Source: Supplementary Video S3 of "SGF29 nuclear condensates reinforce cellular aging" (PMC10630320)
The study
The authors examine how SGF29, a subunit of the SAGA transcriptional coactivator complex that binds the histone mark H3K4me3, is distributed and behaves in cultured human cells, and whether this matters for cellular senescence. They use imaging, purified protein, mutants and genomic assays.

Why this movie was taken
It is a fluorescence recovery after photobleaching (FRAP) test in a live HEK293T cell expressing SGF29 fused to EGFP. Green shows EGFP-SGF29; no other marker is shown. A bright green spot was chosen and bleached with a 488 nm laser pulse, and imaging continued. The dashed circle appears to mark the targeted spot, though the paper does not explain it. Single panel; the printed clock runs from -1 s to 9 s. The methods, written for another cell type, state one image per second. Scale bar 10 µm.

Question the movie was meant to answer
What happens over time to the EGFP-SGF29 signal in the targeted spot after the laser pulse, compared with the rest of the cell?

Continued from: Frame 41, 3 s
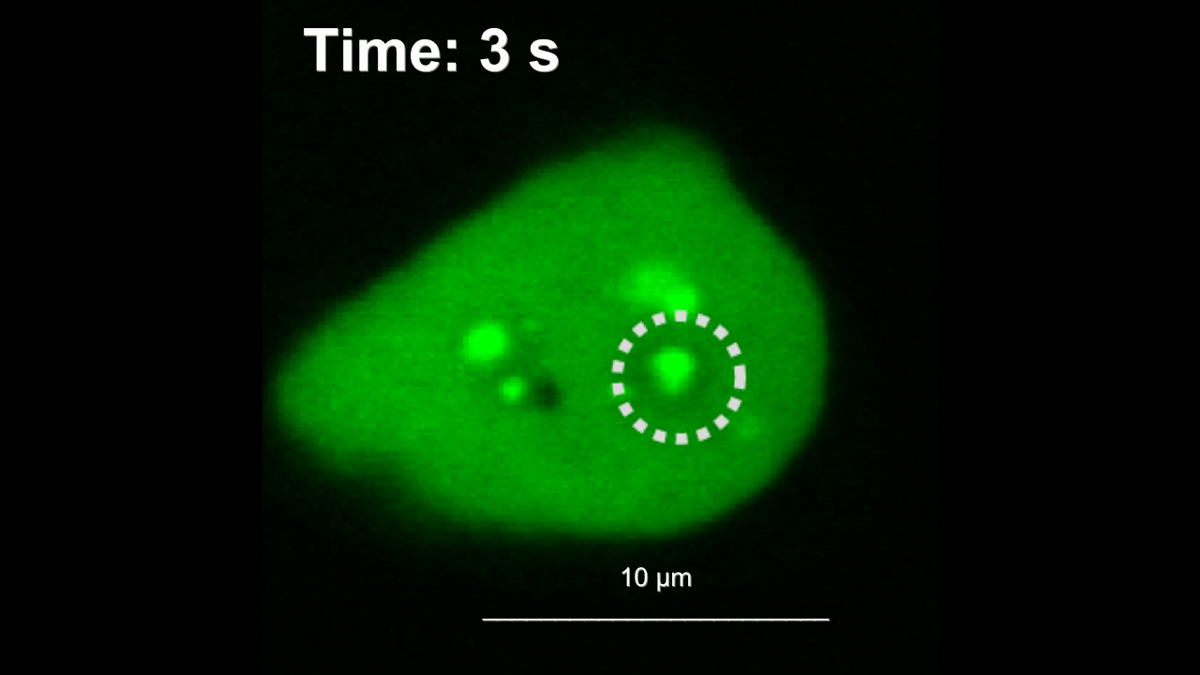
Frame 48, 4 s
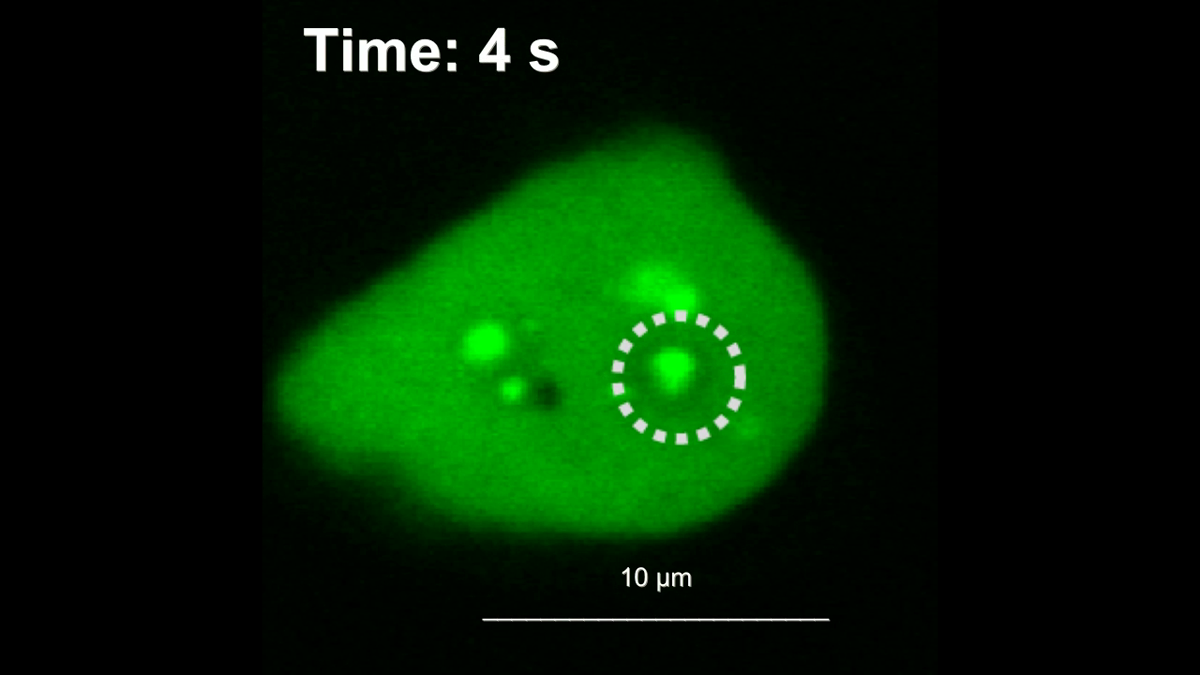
EGFP-SGF29 shows no measurable further exchange over this interval. The clock has moved to 4 s, but the target, the neighbouring pair and the fine grain match the previous image, so this is probably the same exposure still on screen and not evidence of a plateau.

Across the distinct exposures so far, the two bodies of the neighbouring pair have stayed side by side without merging or rounding up, even while SGF29 turned over quickly in the target. These observations don't conflict: molecules can swap within seconds while a viscous condensate, or one held by a scaffold, takes much longer to change shape. In a companion movie of the same fusion protein in hMPCs, neighbouring nuclear foci drift together and merge over minutes to tens of minutes, so a few seconds here are far too short to test whether this pair could fuse. The larger body also looks more diffuse than the small one, so it probably lies at a different depth, and the two may only overlap in this view without touching.

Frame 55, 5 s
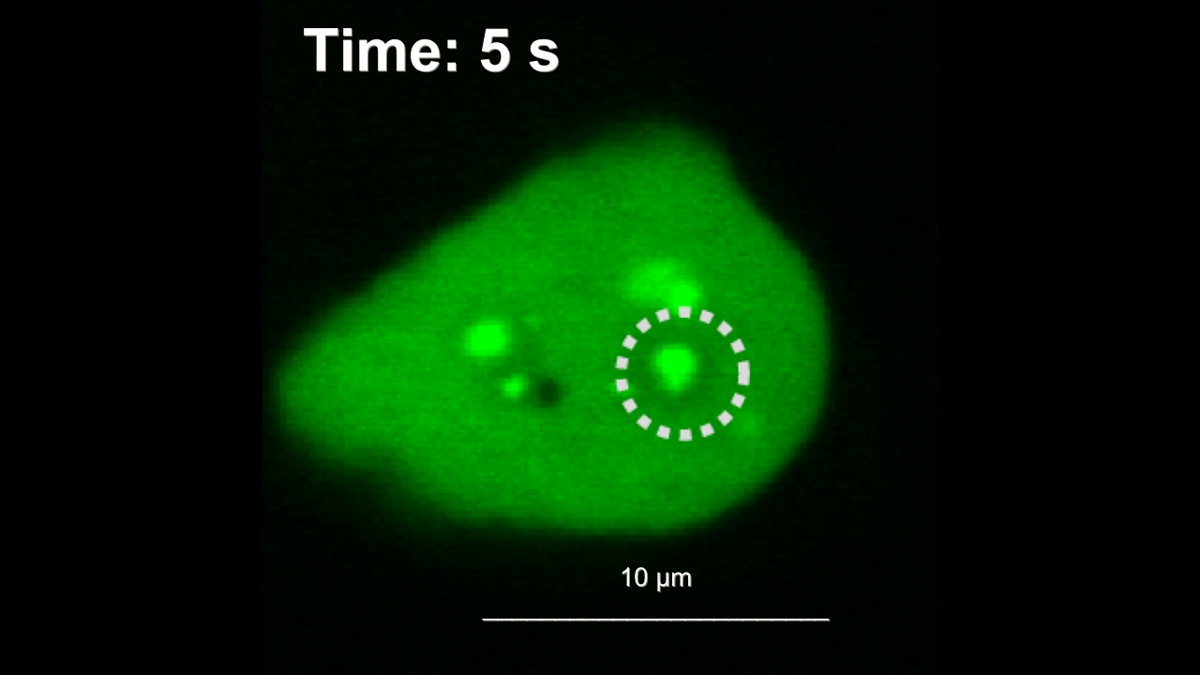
Unbleached SGF29 is still trickling into the targeted focus, but the gain is small: the core is slightly broader and the tapered lobe away from the neighbouring pair is a little brighter. Exchange is probably slowing because fewer bleached molecules remain to be replaced and the fluorescent and dark pools are approaching balance, although display saturation in the core would also make it look slower.

The focus keeps its teardrop outline even though the lobe now carries strong signal. This favours a shape difference, such as a thinner end or a small attached body, over a region of locked SGF29.

The large untouched focus keeps its shape and loses a little bright area while the target gains, so this step is unlikely to be a general change in focus or brightness. A faint dim ring still surrounds the target, so the nearby dilute pool doesn't yet look fully re-equilibrated, though a weaker ring was there before the pulse.

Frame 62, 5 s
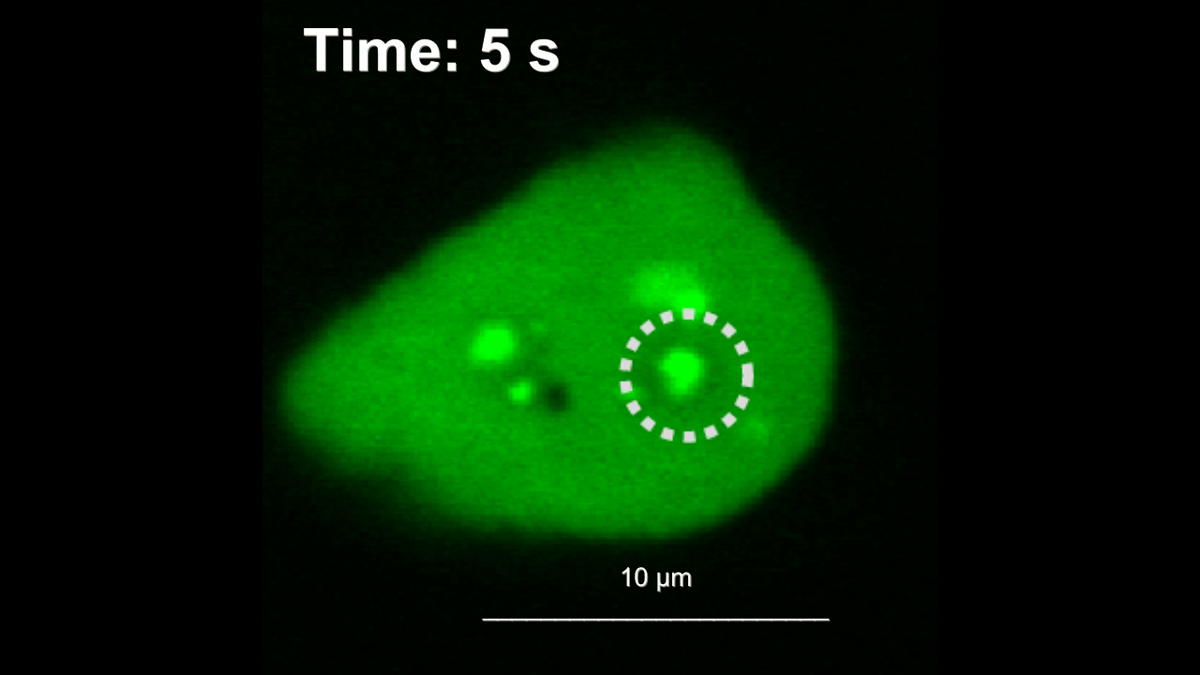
Recovery of the targeted focus is now close to levelling off. A new exposure brings almost no gain: the bright body is only a few percent larger, the lobe away from the neighbouring pair is no brighter, and the teardrop outline is unchanged. That supports reading the taper as shape, such as a thinner end, and not as a part still waiting to fill.

The neighbouring pair and the large untouched focus change little over the same step, while a faint focus near the cell edge becomes slightly clearer. That focus lies on the dimmed side of the cell, so it is probably regaining unbleached SGF29 along with the dilute pool around it, although the whole cell has also drifted by about a quarter of a micrometre and a change in depth could contribute.

The faint dim ring around the target persists about 5 s after bleaching. Part of it was there before the pulse. The rest would be long-lasting for freely diffusing protein, and fits SGF29 slowed by binding or large complexes, or the focus still drawing on the pool around it.

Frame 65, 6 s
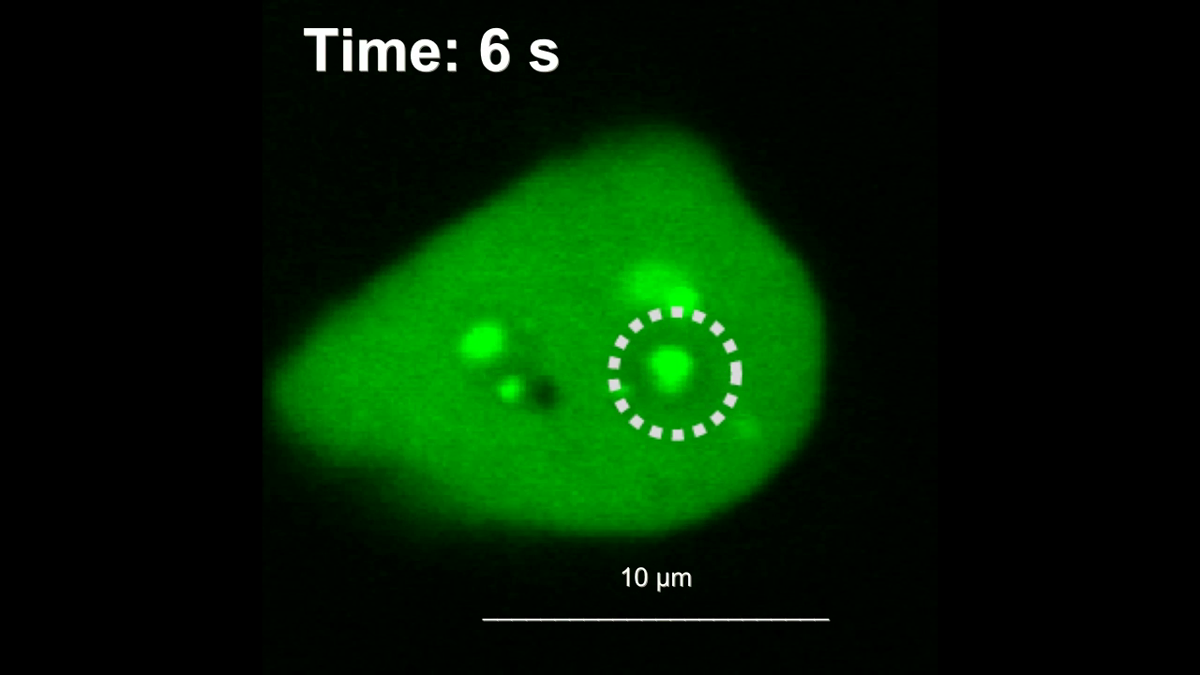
SGF29 exchange in the targeted focus has nearly levelled off. The core is only marginally fuller and smoother, and its displayed brightness matches the large untouched focus, so saturation may hide any remaining gain. At a true plateau, molecules would still be entering and leaving, but fluorescent arrivals and departures would balance.

The focus still tapers on the side away from the neighbouring pair. It already narrowed on that side before the pulse, so the taper is probably mostly shape.

The foci have drifted about 0.3 µm together with the cell while keeping their spacing, so this looks like movement of the whole cell or the stage. Over these seconds the bodies barely move relative to one another, as expected for micrometre-sized condensates in crowded surroundings or anchored to a scaffold, even though their SGF29 turns over. The faint dim ring persists, so the local dilute pool may still be slightly depleted of fluorescent protein.

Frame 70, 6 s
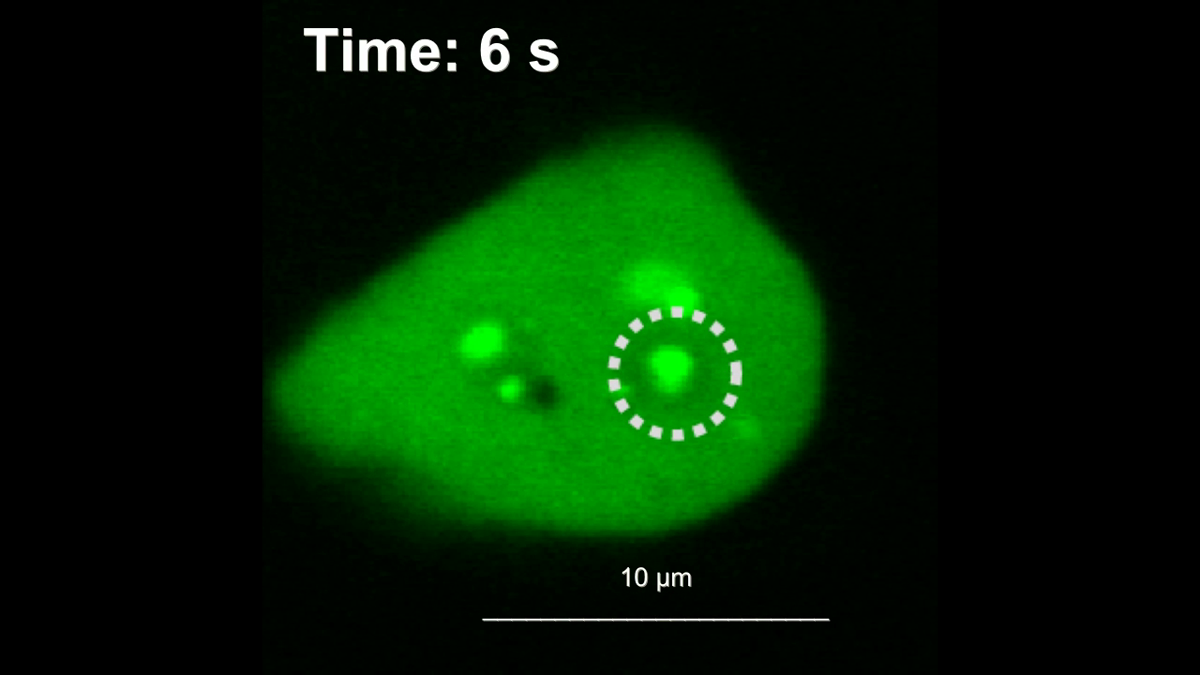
EGFP-SGF29 shows no measurable exchange over this interval. The clock still reads 6 s, and the target, its neighbours and the fine grain are unchanged, so this is probably the same exposure held on screen. It neither confirms nor rules out a plateau.

This exposure does help to identify where the recovered signal came from. The cell cannot have rebuilt it with new protein, because making SGF29 and maturing its EGFP tag takes many minutes, not six seconds. Apart from any EGFP returning from a reversible dark state, the bright focus must therefore hold molecules that were already fluorescent elsewhere in the cell. The donors are visible. Since the pulse the dilute pool has dimmed toward the tapered end while brightening on the target's side, and its average has hardly changed, as expected if unbleached SGF29 is spreading across the cell. The large untouched focus, though still saturated at its centre, has a bright area roughly a quarter smaller than just after the pulse, so it too has probably swapped some fluorescent SGF29 for bleached molecules, or has moved slightly in depth.

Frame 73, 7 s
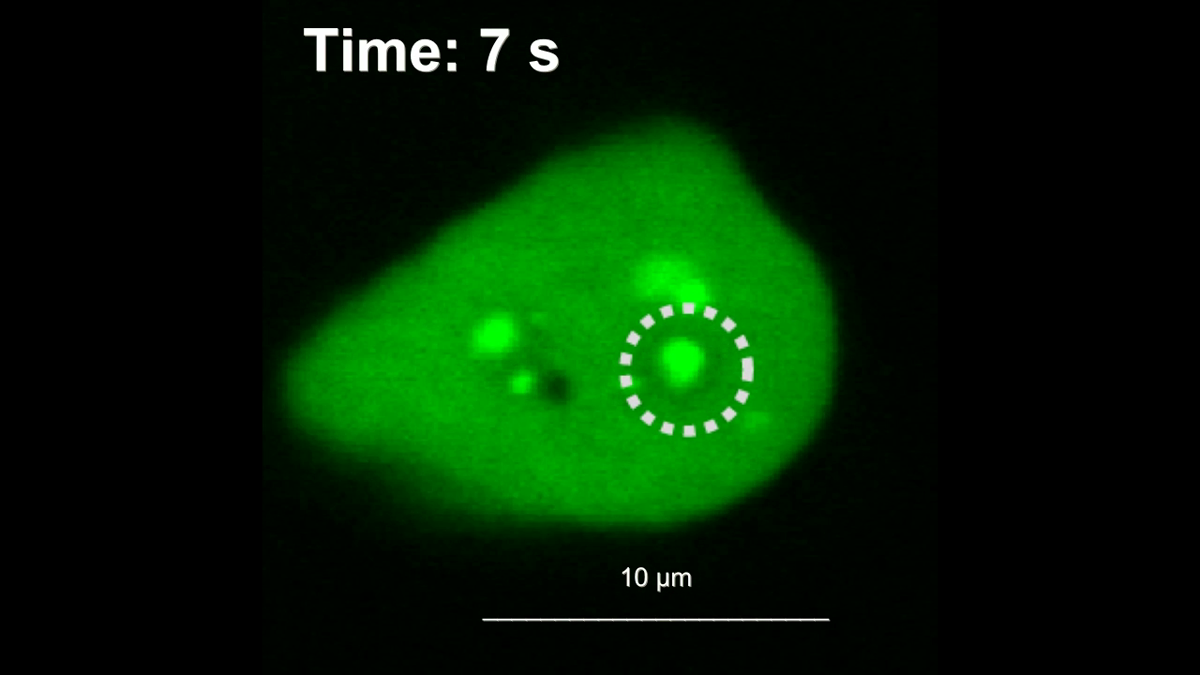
SGF29 recovery in the targeted focus is at or very near its plateau. The body looks only slightly fuller, and its tapered end, away from the neighbouring pair, is a little rounder. The large untouched focus also looks slightly rounder, while the whole cell has drifted about 0.4 µm with its foci. A small change in depth could therefore explain this step as well as late exchange could.

Most of the brightening came in the first few seconds, as expected if most SGF29 in the focus is mobile, though saturation could hide a modest immobile fraction. Because the laser dimmed essentially the whole focus, the recovery mainly reports supply from outside and entry across its boundary. Bleaching only half of a focus would better separate a liquid body from fast binding to clustered sites, which can recover alike in a whole-focus test (PMC9758202).

The dim ring in the dilute pool is still faintly visible, about a tenth below the pool farther out. It was about 6% below before the pulse, so most of what remains is probably a standing feature, either a shell holding less SGF29 or an optical effect around a bright body, and little of it need be left from the bleach.

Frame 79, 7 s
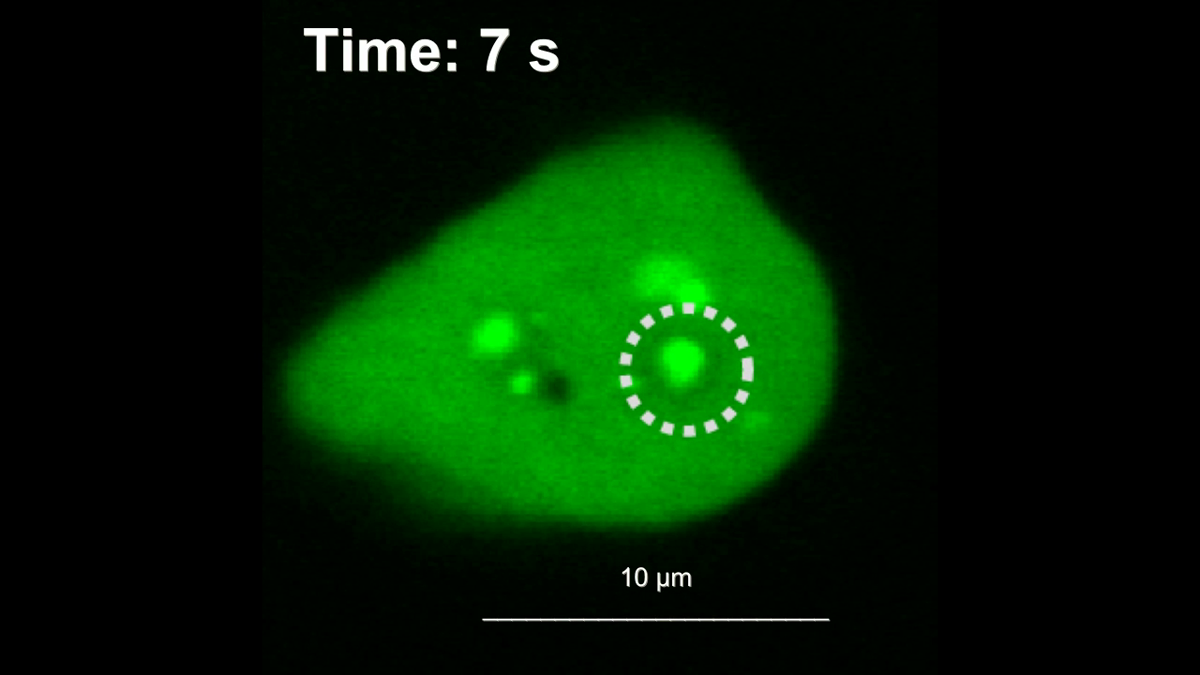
EGFP-SGF29 shows no measurable exchange over this interval. The clock stays at 7 s, and the target, its neighbours and the fine grain are unchanged, so this is probably one exposure held on screen and adds no evidence for or against a plateau.

It does allow a check on how fast dilute SGF29 moves. The dim ring is a poor guide, because most of it was there before the pulse and a fainter ring surrounds the large untouched focus. The gradient across the cell is better: the dilute pool near the target started about 36 display units dimmer than the pool 6 to 8 µm away, and the gap is now about 5. Filling distances of several micrometres in about 7 s needs diffusion of roughly 1 to 3 µm²/s, if each image is about a second apart. Tagged SGF29 in U2OS nuclei has a fast pool near 7.5 µm²/s and a slow, chromatin-associated one near 1.3 µm²/s, against about 31 µm²/s for eGFP alone (PMC5599802). So the dilute SGF29 here is mobile but slowed, probably by large complexes or brief binding.

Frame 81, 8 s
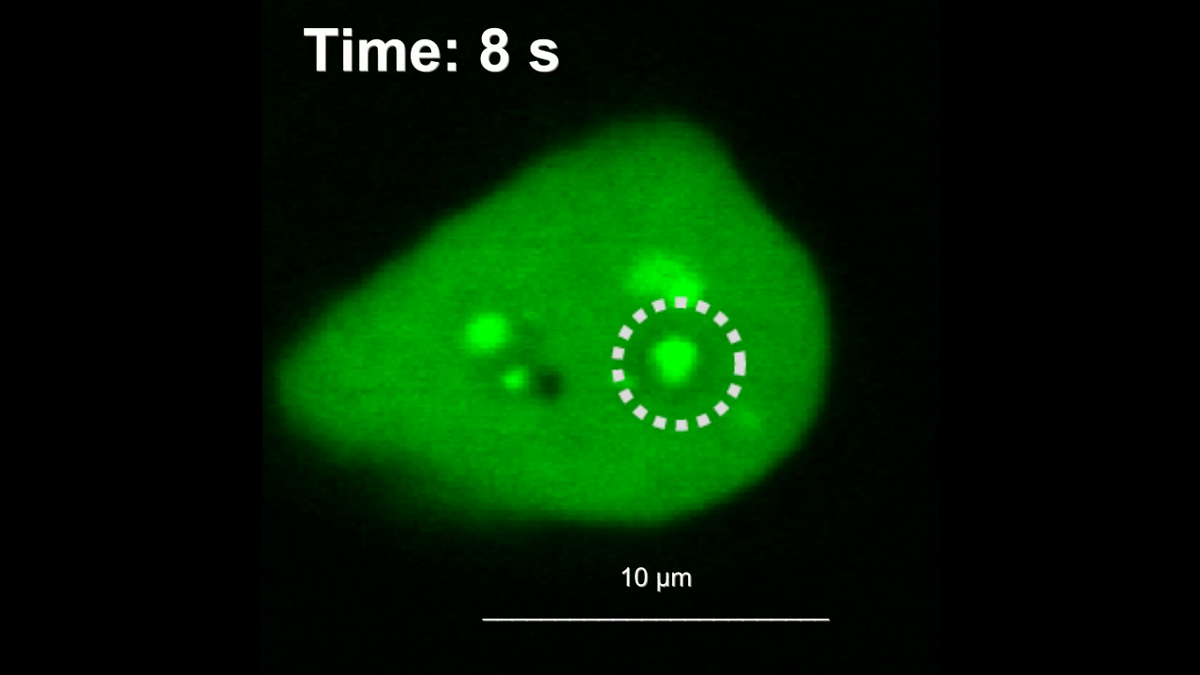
SGF29 in the targeted focus is now at an apparent plateau. A new exposure shows no clear gain in brightness or size, and the body keeps its slight taper away from the neighbouring pair. If the focus is still exchanging, fluorescent SGF29 probably enters about as fast as it leaves, although display saturation could hide a small continuing rise or an immobile remainder.

The cell and its foci have drifted together by about a quarter of a micrometre. The faint focus near the cell edge looks a little weaker, probably because it is moving out of focus, while the small body of the pair holds steady. Repeated imaging has cost little: the dilute pool averaged over the cell is within about 1% of its value just after the pulse, so the slow dimming toward the tapered end is SGF29 redistributing more than further bleaching.

The dim ring around the target has barely changed in depth over the last few exposures. Dilute signal inside it has risen slightly, in step with the pool farther out, as expected if the ring is now mainly a zone that already held less SGF29, or looked dimmer, before the pulse.

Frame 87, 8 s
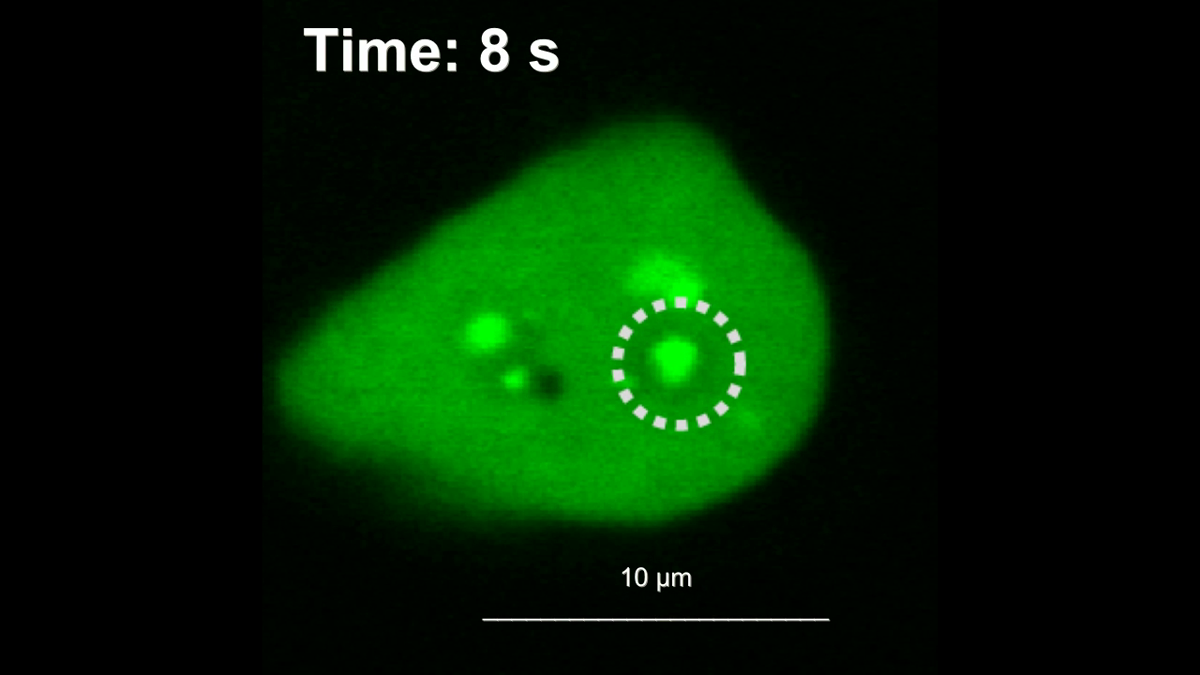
EGFP-SGF29 shows no measurable exchange over this interval. The clock stays at 8 s, and the target, its neighbours and the fine grain are unchanged, so this is probably one exposure held on screen and doesn't strengthen the case for a plateau.

The image does show what the pulse cost the cell. A body about 1.3 µm across holds roughly 1 µm³, while the outlined body probably encloses several hundred, assuming a thickness of a few micrometres. Even if SGF29 is several times more concentrated in the focus, that focus holds only about a percent or so of the total, so refilling it alone would drain little. Yet the dilute pool outside the circle remains about 14% dimmer on average than before the pulse, with little further loss since. The laser must therefore have bleached far more SGF29 than the focus contained, probably because it passed through the depth of the cell while dilute molecules kept diffusing into it. That shared loss should hold even a fully exchanging focus somewhat below its starting brightness, and it helps explain why untouched foci have also faded.

